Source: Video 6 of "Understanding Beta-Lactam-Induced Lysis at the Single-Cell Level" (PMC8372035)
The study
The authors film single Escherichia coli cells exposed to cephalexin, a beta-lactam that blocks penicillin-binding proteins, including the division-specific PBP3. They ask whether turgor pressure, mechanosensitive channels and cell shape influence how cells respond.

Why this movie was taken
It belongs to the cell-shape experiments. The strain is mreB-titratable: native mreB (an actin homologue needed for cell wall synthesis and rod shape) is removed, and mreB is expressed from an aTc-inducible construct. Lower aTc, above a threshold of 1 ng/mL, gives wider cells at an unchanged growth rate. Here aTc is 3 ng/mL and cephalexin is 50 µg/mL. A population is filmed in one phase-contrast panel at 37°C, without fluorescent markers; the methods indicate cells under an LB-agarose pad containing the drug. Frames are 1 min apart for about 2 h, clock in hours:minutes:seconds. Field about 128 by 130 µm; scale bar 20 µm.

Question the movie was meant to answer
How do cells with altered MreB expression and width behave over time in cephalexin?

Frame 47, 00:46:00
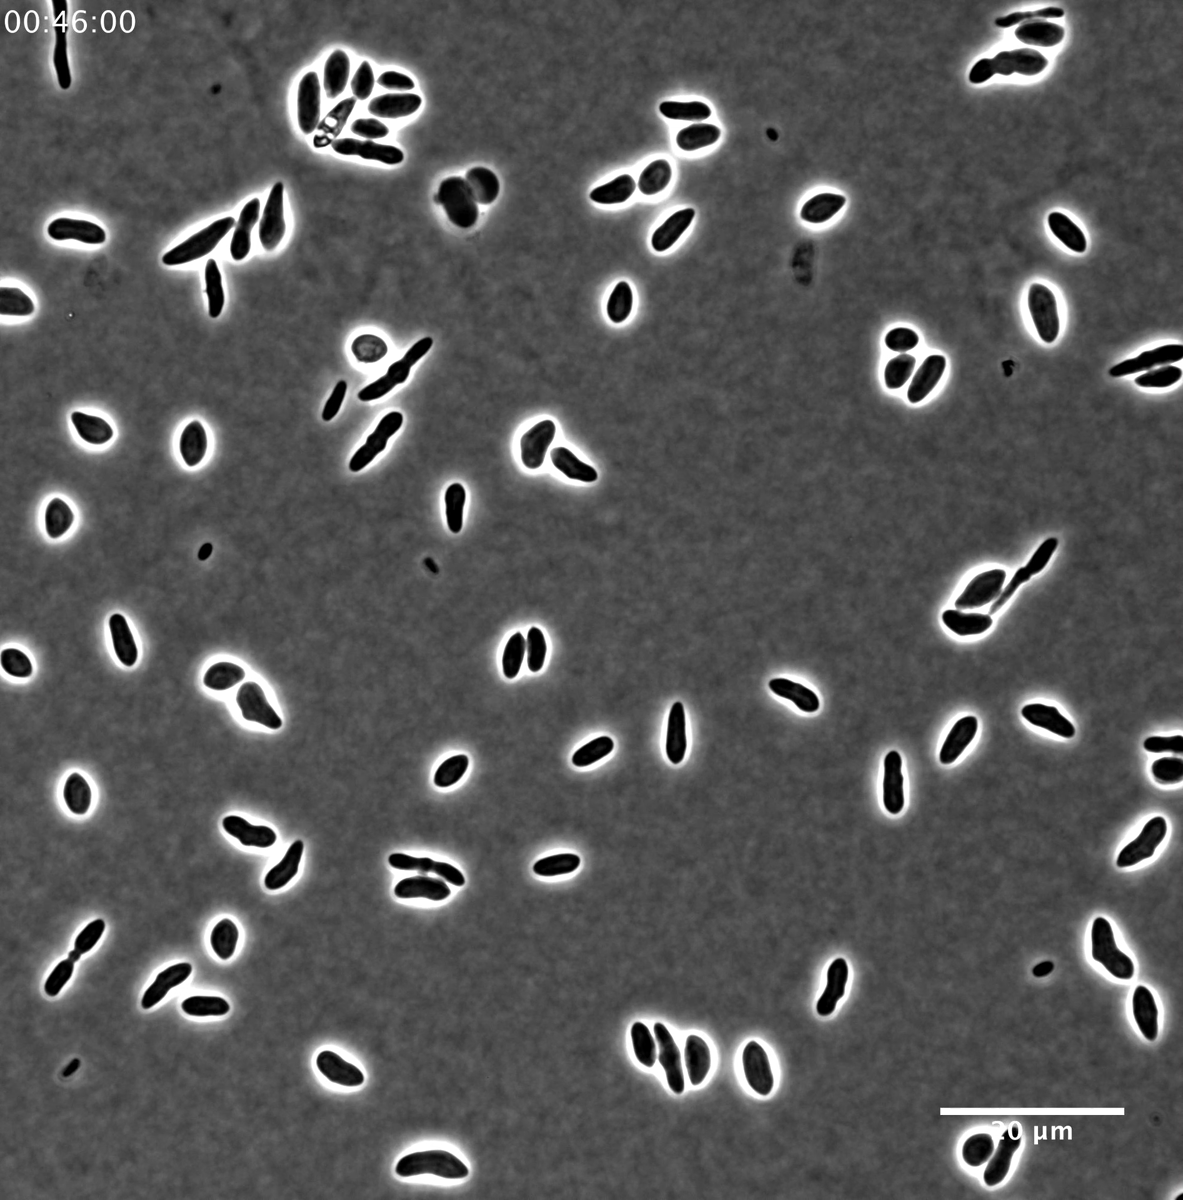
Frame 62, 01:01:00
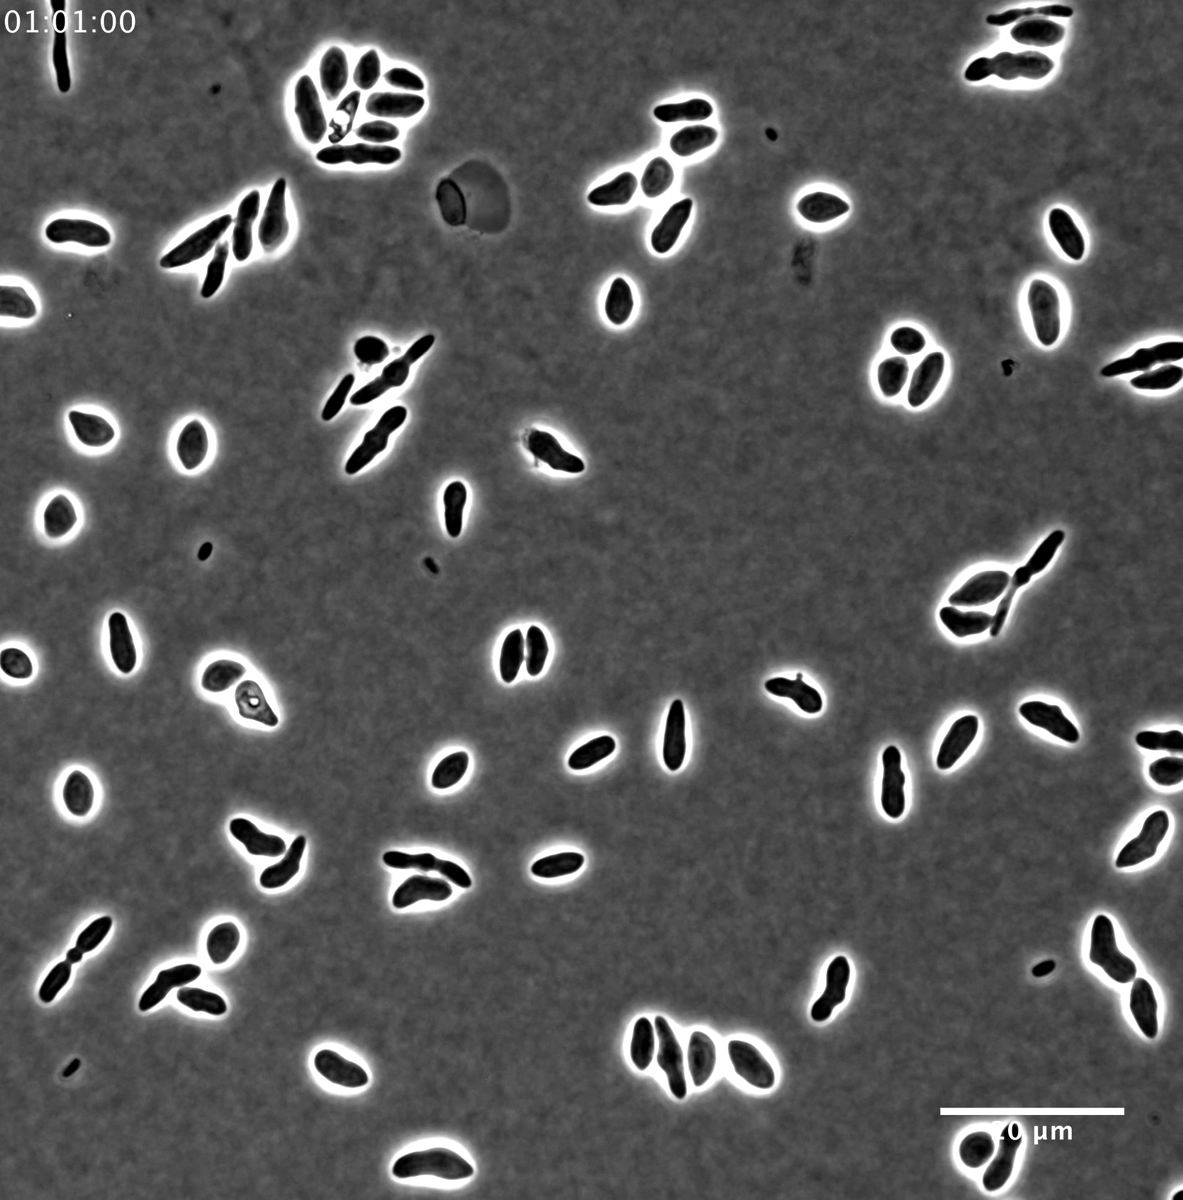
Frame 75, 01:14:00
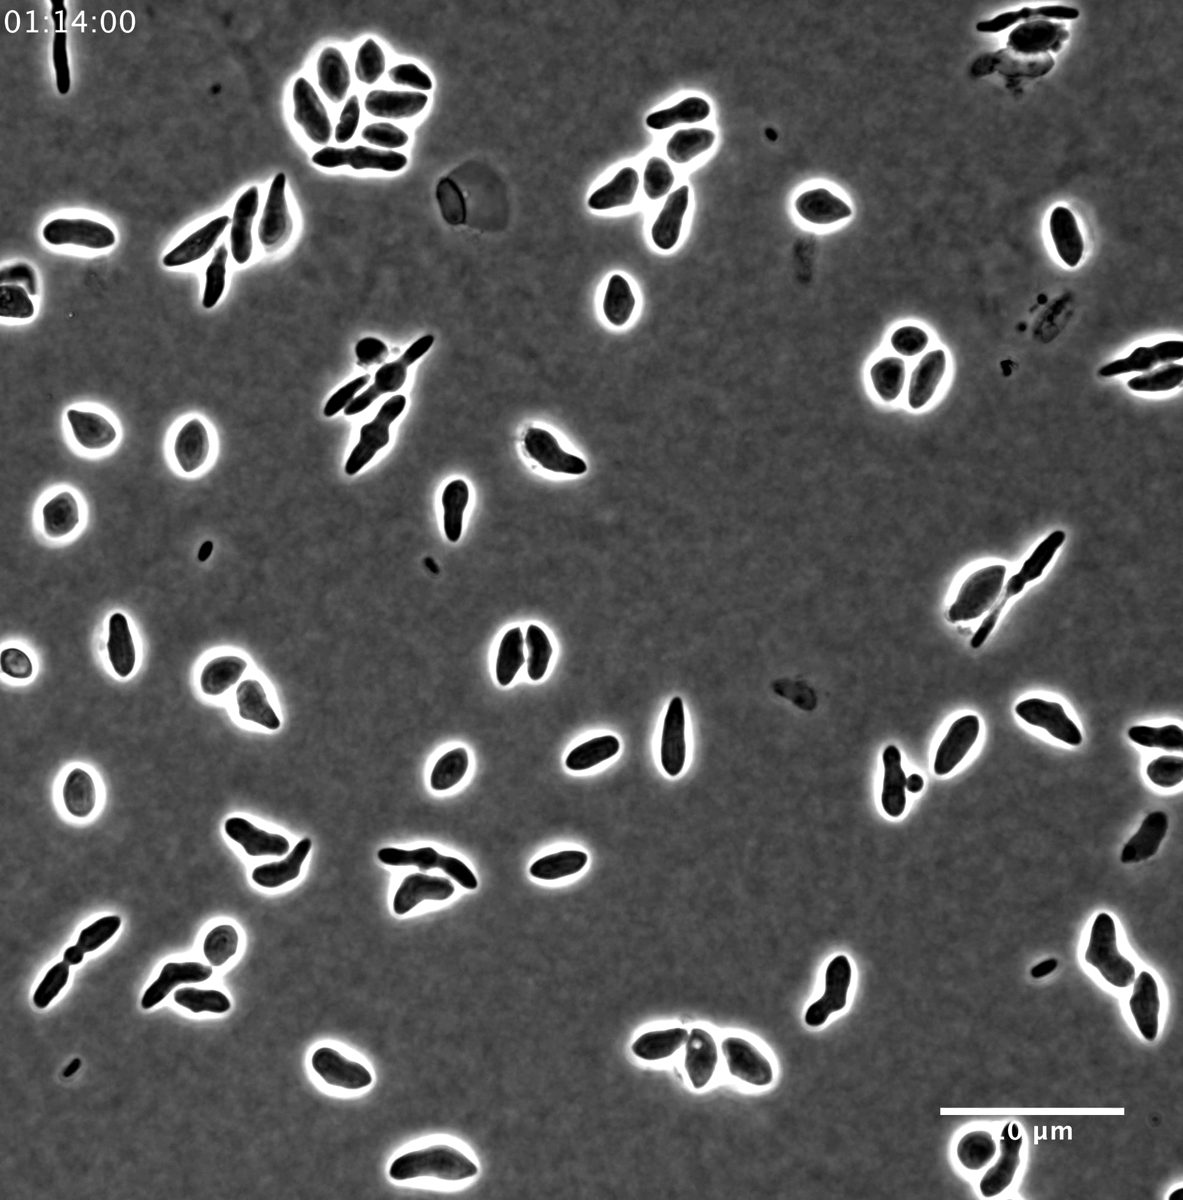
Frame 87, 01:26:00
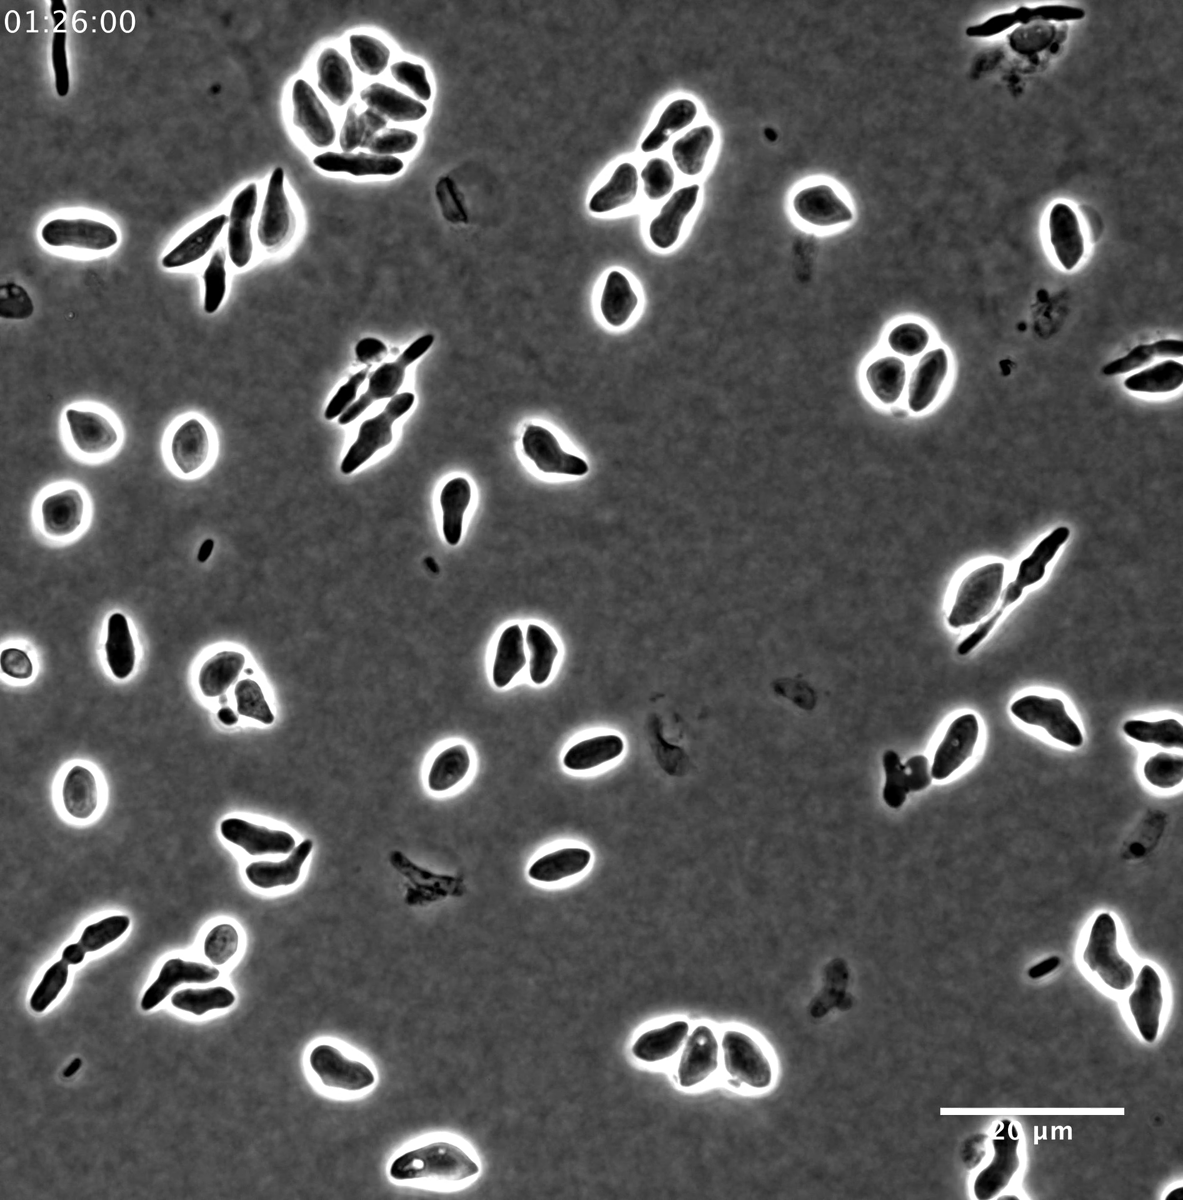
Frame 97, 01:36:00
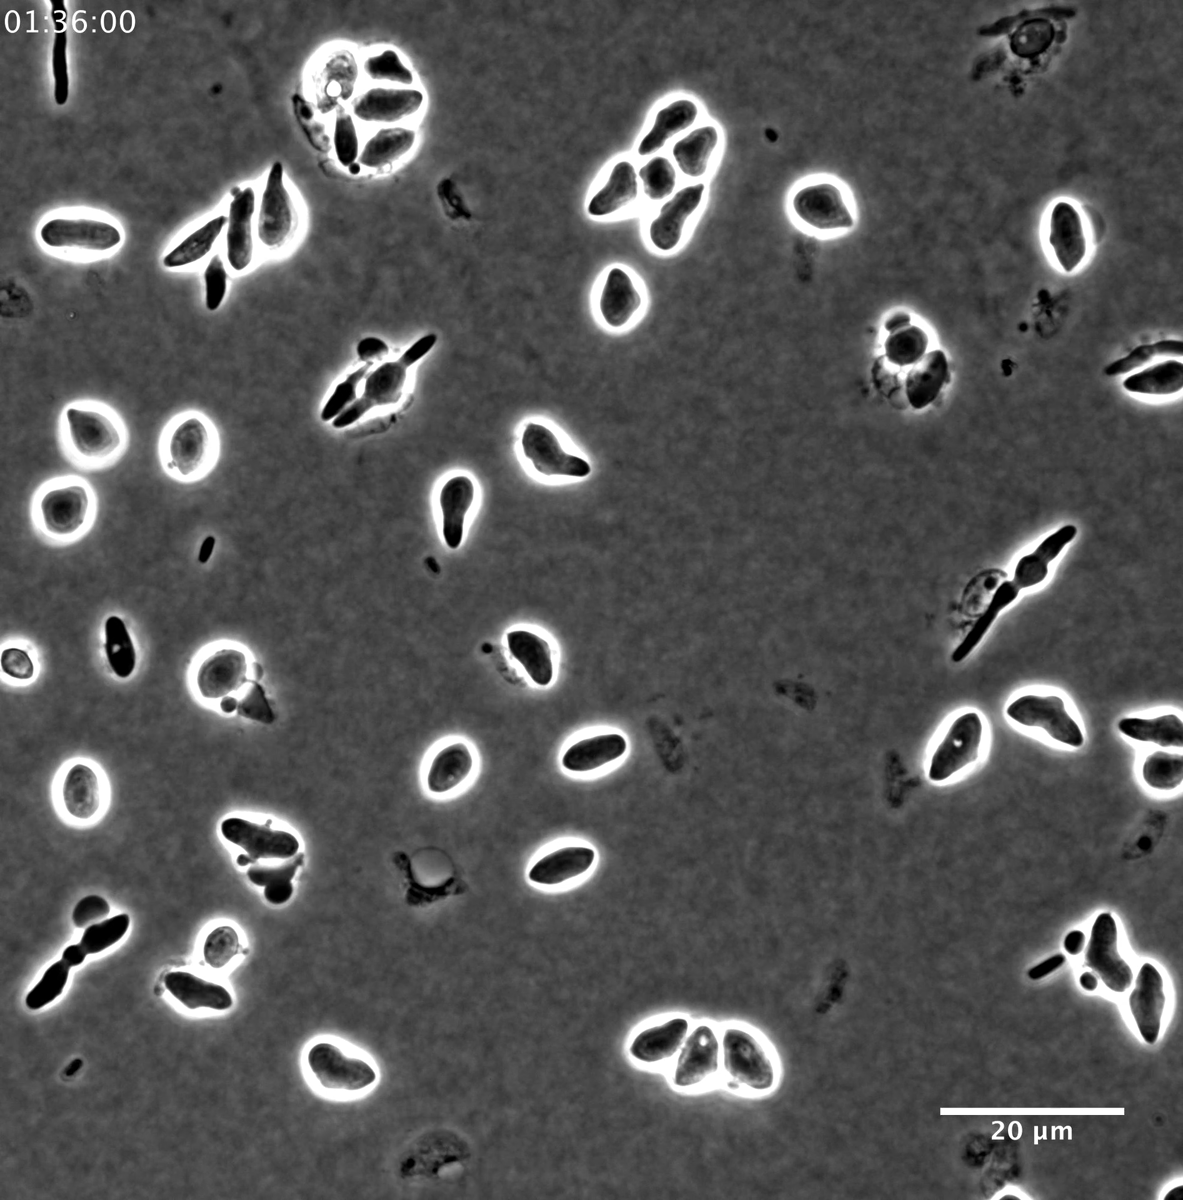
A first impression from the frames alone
Mid-cell bulges inflate for about 80 min without lysing. The rod gains a mid-cell swelling by about frame 38–41. The bulge widens to roughly 3–4 µm while the free arm stays narrow, straight and dark, and the cell is still dense at frame 120. The constricted filament also ends the movie with swellings between narrow arms. In wild-type E. coli under division-blocking beta-lactams, a bulge is generally a short stage before lysis. Here it seems to be a load-bearing compartment that keeps enlarging. Inference: the bulge is at least partly walled and remodelled, perhaps because low MreB lets insertion continue over a wide surface instead of leaving a bare membrane hernia.

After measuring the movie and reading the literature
Bacteria slowly balloon mid-body before bursting
Six bacteria short of the shape protein MreB and blocked from dividing slowly ballooned at their middle for about 45 minutes or more, four then burst and two were still whole when filming stopped; the source paper already describes this loss of shape and pictures one of these cells.

What cannot be tested comes first: the movie has no wall or division-protein label and no high-aTc partner, so whether the swellings are walled, and what drives them, stays inference.

E. coli whose division enzyme PBP3 is blocked normally becomes a thin filament, pushes out membrane and bursts within minutes. The first reader saw mid-cell bulges growing for about 80 min without lysis.

The swelling is real. The upper-left rod widens at mid-cell from 1.4 to 3.9 µm, smoothly, while its arm stays at 1.6-1.7 µm. Widening begins by frame 20-30, and the bulge ends paler, not dense. The right-hand filament's main swelling goes from about 1.8 to 3.4 µm, with a small late dip, over about 50 min.

Survival is not the rule. I followed six constricted cells that swelled this way. Two were intact at frame 120. Four lysed: by frame 82, at 88, by 93 and at 98. Each had been swelling for about 45-60 min. In one, the second stage is plain: a true membrane bleb appears at frame 89-90 and the cell is gone by 93. So there is a slow widening, then a fast end. Wild-type, aqpZ and channel-mutant movies showed thin filaments and round blebs in the frames sampled by eye.

The paper already draws this distinction: cells 'lost shape before membrane bulging', with wide regions apparently at septa flanked by narrow ones. Figure 4D follows a cell that enlarges for 2 h without lysing. Figure 4C is a crop of this movie and includes the rod; it matches about 65 min although captioned 2 h.

The protective reading does badly. True bulges last 3.0 min at 3 ng/mL aTc and 3.1 at 50, and more cells have bulged or lysed by 2 h at 3 ng/mL, about 0.77 against 0.45 read off Figure S6B. Culture density points partly the other way: it holds and later rises at 3 ng/mL but stays low at 50.

Related lemon and bi-lobed shapes arise when FtsZ and MreB are both blocked, and wall synthesis at future division sites continues with PBP3 blocked. I infer that such synthesis, poorly shaped at low MreB, feeds the swelling; passive stretch of a weakened septum is a serious rival.

What remains new is small: the width curve of two cells, and a slow stage of about 45-60 min before lysis in four. The phenomenon is in the source paper.

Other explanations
(1) Passive stretch of a wall cut or weakened at the septum, with little new synthesis: about 35% as the main driver. For: swellings start at constrictions (6 of 6, by selection) and the drug blocks wall synthesis. Against: gradual growth for 45 min or more while the cell elongates; not decisive. (2) An ordinary membrane bulge surviving unusually long: about 7%. For: the 3 ng/mL lifetime histogram has a tail to 25-30 min. Against: symmetric gradual onset; the one visible bleb looks and behaves differently. (3) Optical or halo artefact: under 3%. For: halos cause spikes to about 5 µm in the width trace and probably the filament's darkening at f93. Against: negligible drift, flat arm width by the same measure, outlines visible directly. (4) Neighbours or confinement helping survival: about 10% as a modifier. For: both survivors touch other cells. Against: 3 clustered swollen cells lysed. The rivals concern different steps and do not sum to one.

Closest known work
Nearest: PMC8372035 (source, opened): same movie, one of the same cells pictured, septal widening described before bulging. Left as new: only a width-time curve for 2 cells and a lead time of about 45-60 min before lysis in 4. PMC5624674 (CbtA, opened): FtsZ and MreB blocked together gives lemons with tubular poles, bi-lobed lemons from pre-constricted cells, swelling over hours then lysis, citing Varma 2007; differs in blocking FtsZ, not PBP3. PMC12482147 (KilR, opened): similar lemons from dual inhibition. PMC6269477 (opened): preseptal synthesis with PBP3 blocked; no swelling described in the passages read. PMC10269673 (FtsE overexpression, opened): non-lytic mid-cell bulges attributed to excess peptidoglycan synthesis; different cause. PMC1951832 (Varma 2007): attempted, not available. PMC13423804: abstract only.

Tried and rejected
Widths along hand-placed axes failed in the filament's lower arm (0.1-0.2 µm near f41-56) and underestimated late widths; not used. Fixed-line widths spiked across neighbours; the kymograph replaced them for the rod. The filament's f93 darkening as leakage was set aside: it coincides with lysis of the overlapping oval. Two crops missed their target cells. No population-wide survival count and no quantitative width comparison with wild type were made.

